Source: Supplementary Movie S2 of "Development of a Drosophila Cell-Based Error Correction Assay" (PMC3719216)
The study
The authors express the human kinesin-5 motor Eg5 in cultured Drosophila S2 cells, whose own kinesin-5 (Klp61F) is not affected by available kinesin-5 inhibitors, with the aim of building a live-cell assay for correction of kinetochore-microtubule attachments.

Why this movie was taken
It is part of the basic description of the human motor in fly cells. A live S2 cell from a stable line expresses GFP-α-tubulin (microtubules) and copper-inducible human Eg5-mCherry (the motor). No RNAi or drug treatment is mentioned for this movie. The cell is in metaphase at the start. Layout: upper left, tubulin in grey; upper right, human Eg5 in grey; lower left, merge with tubulin green and Eg5 red; lower right, clock, apparently min:s, from 00:00 to 27:45. There are 56 frames, which works out at about 30 s apart. Imaging was on an inverted fluorescence microscope at room temperature. Scale bar 10 µm.

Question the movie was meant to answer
Where is human Eg5 in a Drosophila cell relative to the microtubules, and does its distribution change as the cell divides?

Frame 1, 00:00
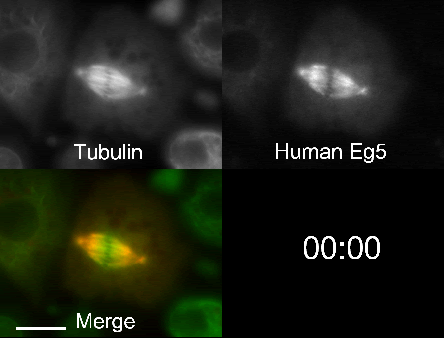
The spindle of this S2 cell is a bipolar array of dynamic microtubules, and human Eg5 has joined it alongside the fly's own Klp61F, which should still be present since no RNAi is mentioned. Kinesin-5 motors are tetramers with a motor pair at each end. From other work, they crosslink antiparallel microtubules and walk toward both plus ends, pushing the poles apart, and Cdk1 phosphorylation of the tail promotes spindle binding in mitosis (PMC2592692). The movie asks whether the human protein finds the fly spindle and redistributes as the cell divides.

The cell is in metaphase: GFP-tubulin shows a compact spindle about 13 µm long with two focused poles and fibre bundles running between them. Eg5-mCherry coats both half-spindles and reaches the poles, over a weak cytoplasmic pool, so much of the motor is microtubule-bound. Eg5 drops to less than half in a narrow band at the equator, where the unlabelled chromosomes presumably sit. Tubulin hardly dips there, so microtubule density alone does not explain the gap; Eg5 probably favours the half-spindles, perhaps through poleward transport or a binding partner. The vertebrate partner TPX2 is an unlikely guide here, because its fly relative lacks the kinesin-5-binding domain (PMC3227607). Neighbouring interphase cells have microtubule networks but little Eg5 signal, which could reflect low expression as well as weak interphase binding.

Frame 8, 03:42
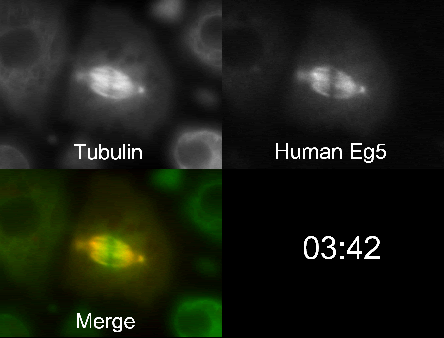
The spindle holds a metaphase steady state: it stays close to 13 µm long and bipolar, with no sign of anaphase elongation. From other work, S2 spindle microtubules keep turning over and fluxing poleward during this time, with kinesin-5 sliding among the contributors, so constant length probably reflects balanced outward and inward forces.

Human Eg5 keeps its pattern through this turnover, still on both half-spindles and the pole foci and still depleted at the equator, which tubulin crosses. The gap is therefore a sustained feature of metaphase, consistent with continual motor exchange or transport, though the movie cannot separate these. Eg5-mCherry is somewhat dimmer overall, which bleaching could explain without motor release.

The poles do change subtly. At each end a small focus carrying tubulin and Eg5 now stands more apart from the main fibre bundles, and one is fainter and more diffuse. Centrosomes are often loosely attached in S2 cells, so this may be partial separation; a pole tilting out of focus could look similar.

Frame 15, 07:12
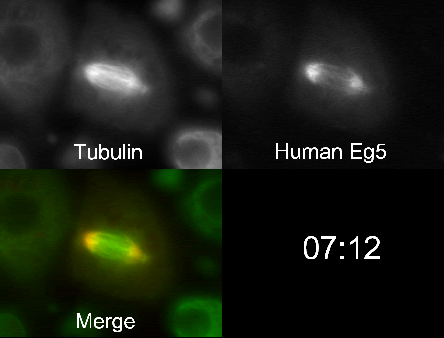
The cell has probably entered anaphase. Between about 05:12 and 06:12 the Eg5 pattern changes from two broad half-spindles with a narrow equatorial gap to two compact polar caps, and the gap widens to about 6 µm by 07:12. With chromosomes unlabelled, the likeliest reading is that the sister chromatids have separated and kinetochore fibres are shortening toward the poles, gathering Eg5 into the shrinking half-spindles.

GFP-tubulin remains strong across the middle as straight, parallel bundles, presumably interpolar microtubules, so Eg5 has not left simply because its tracks disappeared. Only faint Eg5 remains on these fibres, as thin lines along the spindle's edges. Falling Cdk1 activity could also weaken binding there, but the bright caps show the motor has not come off the spindle generally, and bleaching cannot explain this relocation.

The main fibre body has lengthened by about a quarter, from roughly 8.6 to 11 µm, and its ends have moved out to the formerly separate pole foci. The span from tip to tip has therefore barely changed, because the loose pole foci had already been lying beyond the body. In S2 cells chromatid movement and spindle elongation usually overlap (PMC3080273), so interpolar sliding has probably already begun, although microtubule growth at the body's ends could contribute.

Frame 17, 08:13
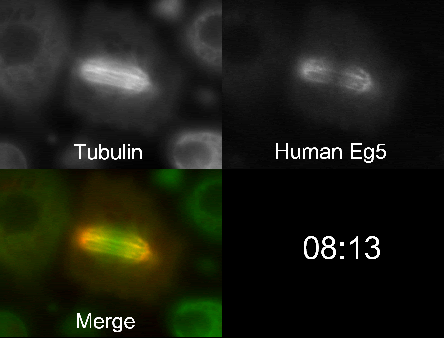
The spindle's elongation now carries its tips outward, so anaphase B is becoming visible. The fibre body reaches about 13 µm, the span from tip to tip has grown by roughly a tenth, and the tapered poles have become blunt ends of near-parallel bundles. From other work in S2 cells, poleward flux falls but does not stop at this stage, and slower flux goes with faster elongation (PMC3080273), as expected if interpolar sliding pushes the poles apart. Fly Klp61F and human Eg5 could both contribute here, but the movie cannot assign the force.

Human Eg5 is redistributing again. The polar caps are still bright at 07:42, with thin Eg5 lines along the spindle's edges. By 08:13 the caps have lost more than a third of their brightness while the cell's total Eg5 hardly falls, so the motor has moved rather than bleached. Eg5 streaks now run inward along several bundles from each pole, so the caps were a brief stage. Plus-end-directed walking, or release at the poles and rebinding as Cdk1 falls, could explain this shift. Eg5 still thins out at the equator, where tubulin is continuous and antiparallel overlap is expected, so it is not yet enriched at the likely sliding zone.

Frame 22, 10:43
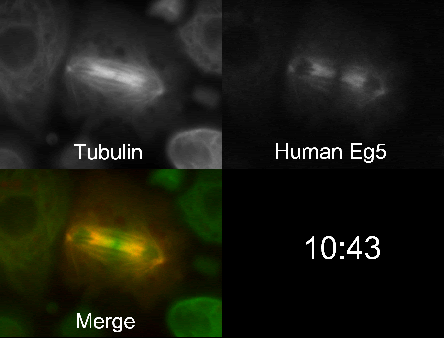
Anaphase B is now clear. The spindle lengthens from about 15 to about 19 µm, mostly before 09:43 and more slowly after, as its poles draw out into pointed tips. Tubulin concentrates in a central bundle, so interpolar microtubules are probably being organised into a central spindle. Fine fibres fan from the poles, consistent with astral growth, though neighbouring cells also sharpen at 09:43, so a focus shift may help reveal them.

Human Eg5 has already left the caps for two broad bands flanking the equator by 08:43. The inner edges of its two zones close in by about 2 µm per side between 07:42 and 08:43, close to the 1.7 to 1.8 µm/min at which Xenopus Eg5 moves microtubules in vitro (PMC2592692). Plus-end-directed walking is therefore fast enough, though selective rebinding remains possible. The bands then resolve into bright bars, with small foci remaining at the pole tips. The dark pockets behind the bars, weak in tubulin too, probably hold the segregated chromatids.

The equatorial Eg5 gap has narrowed to about 3 µm, yet tubulin crosses it. Eg5's exclusion from the middle suggests that the core overlap is occupied by other crosslinkers, perhaps Feo (the fly PRC1), which partly restricts kinesin-5 from the midzone in fly embryos (PMC5192431). Sliding by Eg5 at the overlap edges is plausible but untested. The cell margin beside the equator on one side begins to look slightly concave after 09:43, too shallow to call a furrow.

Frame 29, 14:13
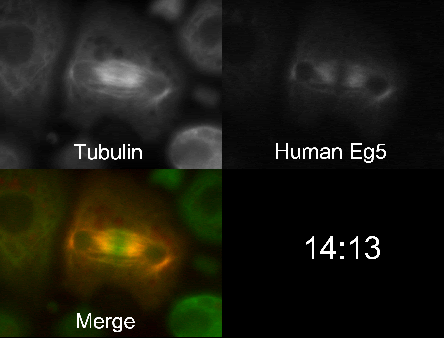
The cell is passing from late anaphase toward telophase, and its spindle is becoming a compact central spindle. The span between poles hardly changes, near 19 µm, so elongation has largely ended. GFP-tubulin withdraws from the polar regions into a shorter, broader barrel about half the spindle's length, probably as minus ends depolymerise while crosslinkers stabilise the overlap.

The dark pockets grow into sharply rounded zones by 12:13, excluding both tubulin and Eg5, while microtubules skirt around them. This strengthens the reading that they hold segregated chromatin, now probably decondensing, though a nuclear envelope cannot be seen.

The two Eg5 bands broaden with the barrel and draw toward the equator, their peaks going from about 8.5 to under 6 µm apart, mostly by 13:13. They lose their polar side as the barrel shortens, while their inner edges hardly advance. A straight Eg5-poor stripe about 3 µm wide crosses the tubulin-rich midzone, so exclusion from the presumed overlap persists. The bands are also dimmer, through bleaching, release or both. Eg5 also marks fibres arching behind the chromatin, probably astral microtubules.

The indentation of the cell margin beside the equator on one side is now clear, possibly an early furrow, but the bundles are not yet pinched.

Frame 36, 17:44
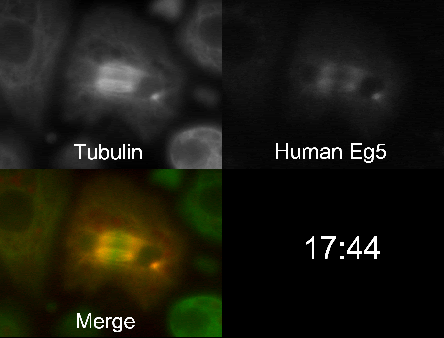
The cell is in telophase, and its microtubules are consolidating into a mature central spindle. The tubulin barrel shortens slightly, from about 10 to 9 µm, and its ends become blunter, while its fibres resolve into a few thick bundles. Fine fibres that skirted it at 14:13 fade or merge with it. Minus-end depolymerisation with bundling of the stable overlap probably accounts for this.

Human Eg5 keeps its two flanking bands, at nearly the same spacing and brightness although the cell's total Eg5 signal falls, so the motor stays on these microtubules. The Eg5-poor midzone stripe remains equally wide but has lower contrast, as slightly more signal now lies within it.

At one pole, the fibres behind the chromatin zone shrink to a compact focus of tubulin and Eg5, probably the centrosome with a reduced aster, which is already moving round the zone's edge toward the equator. The opposite pole's arcs fade and its chromatin zone blurs, perhaps partly because it tilts out of focus. The two zones come about 2 µm closer together, so elongation has ended, though tilt could exaggerate the approach.

The one-sided indentation persists beside the equator at about the same depth, and the bundles remain unpinched.

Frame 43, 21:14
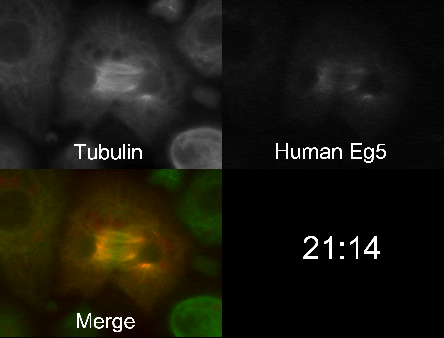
The telophase cell keeps its central spindle while its microtubules reorganise around the daughter chromatin. The tubulin barrel no longer shortens; its bundles splay slightly at their ends against the rounded chromatin zones, suggesting that a stable crosslinked core remains.

At one pole, the presumed centrosome shifts from behind its chromatin zone to the zone's side, nearer the equator, and fans out fibres toward the cortex. An interphase-like aster is probably growing, although a focus jump at 18:44 also sharpens fibres in neighbouring cells. Rotation of the chromatin mass could contribute to the shift. The opposite chromatin zone is distinct again, so its earlier blurring was largely a focus or tilt effect.

Human Eg5 still marks this centrosome and both flanks of the barrel, as streaks on individual bundles, dimmer but still sparse in the tubulin-rich midzone. The dimming comes mainly at the focus jump, so it does not by itself show that Eg5 leaves the bundles. The bands keep their spacing, so Eg5 is not progressively filling the overlap.

The one-sided indentation looks sharper after the focus jump but is no deeper than at 14:13. It may be an asymmetric furrow, yet ingression appears stalled and the bundles remain unpinched.

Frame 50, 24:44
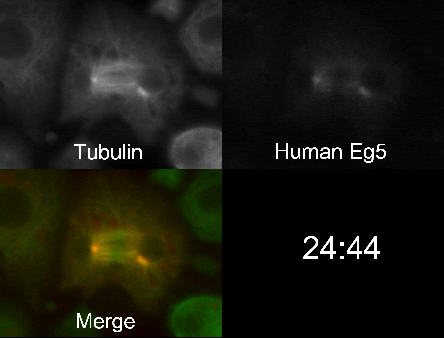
The telophase cell is reorganising its microtubules around two foci on the inner sides of the daughter nuclei, facing the central spindle. The presumed centrosome that had reached the side of its chromatin zone keeps moving inward. It joins the corner of the barrel by about 23:14, its fibres still reaching toward the cortex. At the other end, a focus of tubulin and Eg5 emerges by 22:14 between the barrel and the chromatin zone. It is probably the second centrosome, although converging bundle ends could look similar. In zebrafish and human cells, centrosomes can move toward the intercellular bridge late in division (PMC8933627); pulling by microtubules linked to the barrel could act here.

Human Eg5 is now brightest at these two foci while the flanking bands fade, so bleaching alone does not explain the pattern. The midzone remains Eg5-poor.

The barrel is no longer static: the end carrying the new focus moves outward by about 1 µm, mostly by 23:14, and the two nuclei move about 1.5 µm farther apart. Its bundles separate into an outer pair with a dimmer core. Bundle growth or sliding, or spreading of the daughter cells, could each cause this lengthening. The one-sided indentation broadens into an arc without clearly deepening, so ingression still appears stalled.

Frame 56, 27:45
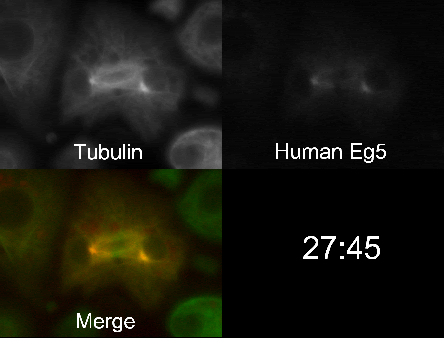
The cell ends the movie in late telophase, with its central spindle intact and an interphase-like microtubule array growing around it. Fibres from the two foci extend more clearly through the cytoplasm, including one running past a daughter nucleus toward the cortex, which supports their identity as centrosomes. One focus shifts from the barrel's corner toward the middle of its end, so each now sits between the barrel and a rounded nucleus.

The barrel lengthens again, by about 1 µm, and both the foci and the nuclei move slightly farther apart. Its outer bundles bow apart around a dimmer core, perhaps because overlap is being lost or remodelled there. The bundles are not pinched, and the one-sided furrow does not visibly deepen, so cytokinesis is incomplete at 27:45; whether it is slow or failing cannot be told.

Human Eg5 remains on both foci and, faintly, on adjoining bundle ends, still sparse in the tubulin-rich midzone. Across division, then, it binds fly spindle microtubules and redistributes from half-spindles to polar caps, midzone-flanking bands and finally these foci. Its function is not tested here.

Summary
This S2 cell divides with a spindle of dynamic microtubules that human Eg5 joins, presumably alongside the fly's own Klp61F. In metaphase (00:00 to about 05:12) the bipolar spindle holds a length near 13 µm, with Eg5 on both half-spindles and poles. Eg5 gathers into polar caps between about 05:12 and 06:12, probably as chromatids separate and kinetochore fibres shorten. The fibre body lengthens from about 05:42, and the tips follow after 07:12, so anaphase A and B probably overlap, as is usual in S2 cells (PMC3080273). The spindle reaches about 19 µm by 10:43, nearly half again its metaphase length. Eg5 moves from the caps to bands flanking the equator between 07:42 and 08:43. Interpolar sliding probably drives elongation, but the movie cannot assign force to either kinesin-5.

From 10:43 to 17:44 tubulin consolidates into a compact central spindle between rounded, tubulin-excluding chromatin zones, which draw about 2 µm closer after 14:13. A presumed centrosome, joined by a second focus by 22:14, takes up position between nucleus and central spindle, and an interphase-like array grows. After 21:14 the central spindle lengthens again by about 2 µm and the nuclei move apart. A one-sided indentation, clear by 14:13, does not deepen, and the bundles remain unpinched at 27:45.

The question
The movie answers both parts clearly for this one cell. Human Eg5 binds fly spindle microtubules, and its distribution changes as the cell divides: half-spindles and poles in metaphase (00:00), polar caps in early anaphase (06:12 to 07:42), bands flanking the midzone (from 08:43, fading late), and two presumed centrosomes late in telophase (24:44 to 27:45). Eg5 stays sparse at the equator while tubulin crosses it, so it does not simply follow microtubule density. Another induced cell, in the paper's Movie S1, goes through half-spindles, caps and midzone-flanking bands in the same order. The gradual fall in total Eg5 signal begins in metaphase and fits bleaching, although slow loss is not excluded. The mechanism, the match to native Klp61F and Eg5's function are not tested.

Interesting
1. Eg5 avoids the tubulin-rich midzone from anaphase into telophase. Other crosslinkers such as Feo may occupy the overlap, or Eg5 may bind it poorly. In fly embryos Feo partly restricts kinesin-5 from the midzone, and more binds when Feo is gone (PMC5192431). The depletion is clear; the cause here is a guess. Imaging Eg5 with Feo, then depleting Feo by RNAi, would test this, although Feo loss may also disrupt the overlap itself.

2. Eg5 leaves the polar caps for the midzone flanks within about one minute. Its inner edges advance about 2 µm per side, close to the 1.7 to 1.8 µm/min of Xenopus Eg5 in vitro (PMC2592692), so walking toward plus ends is fast enough. Detachment and rebinding as Cdk1 activity falls fits equally well. The shift is certain, the route unknown. Photoactivating Eg5 at one pole, and comparing motor-dead and non-phosphorylatable tail mutants, would help separate these.

3. Both presumed centrosomes end beside the central spindle while the furrow is one-sided and seems stalled about 22 minutes after anaphase onset. In Movie S1 the central spindle of another Eg5-expressing cell is a narrow bundle about 13 minutes after anaphase onset, so Eg5 expression alone need not block this step. Expression level, strong spreading of this cell or imaging light could slow it. Microtubule linkage might pull the centrosomes inward. I am moderately sure of the position but not of the cause. Centrosome, DNA and myosin markers, with non-induced controls imaged for longer, would test this.

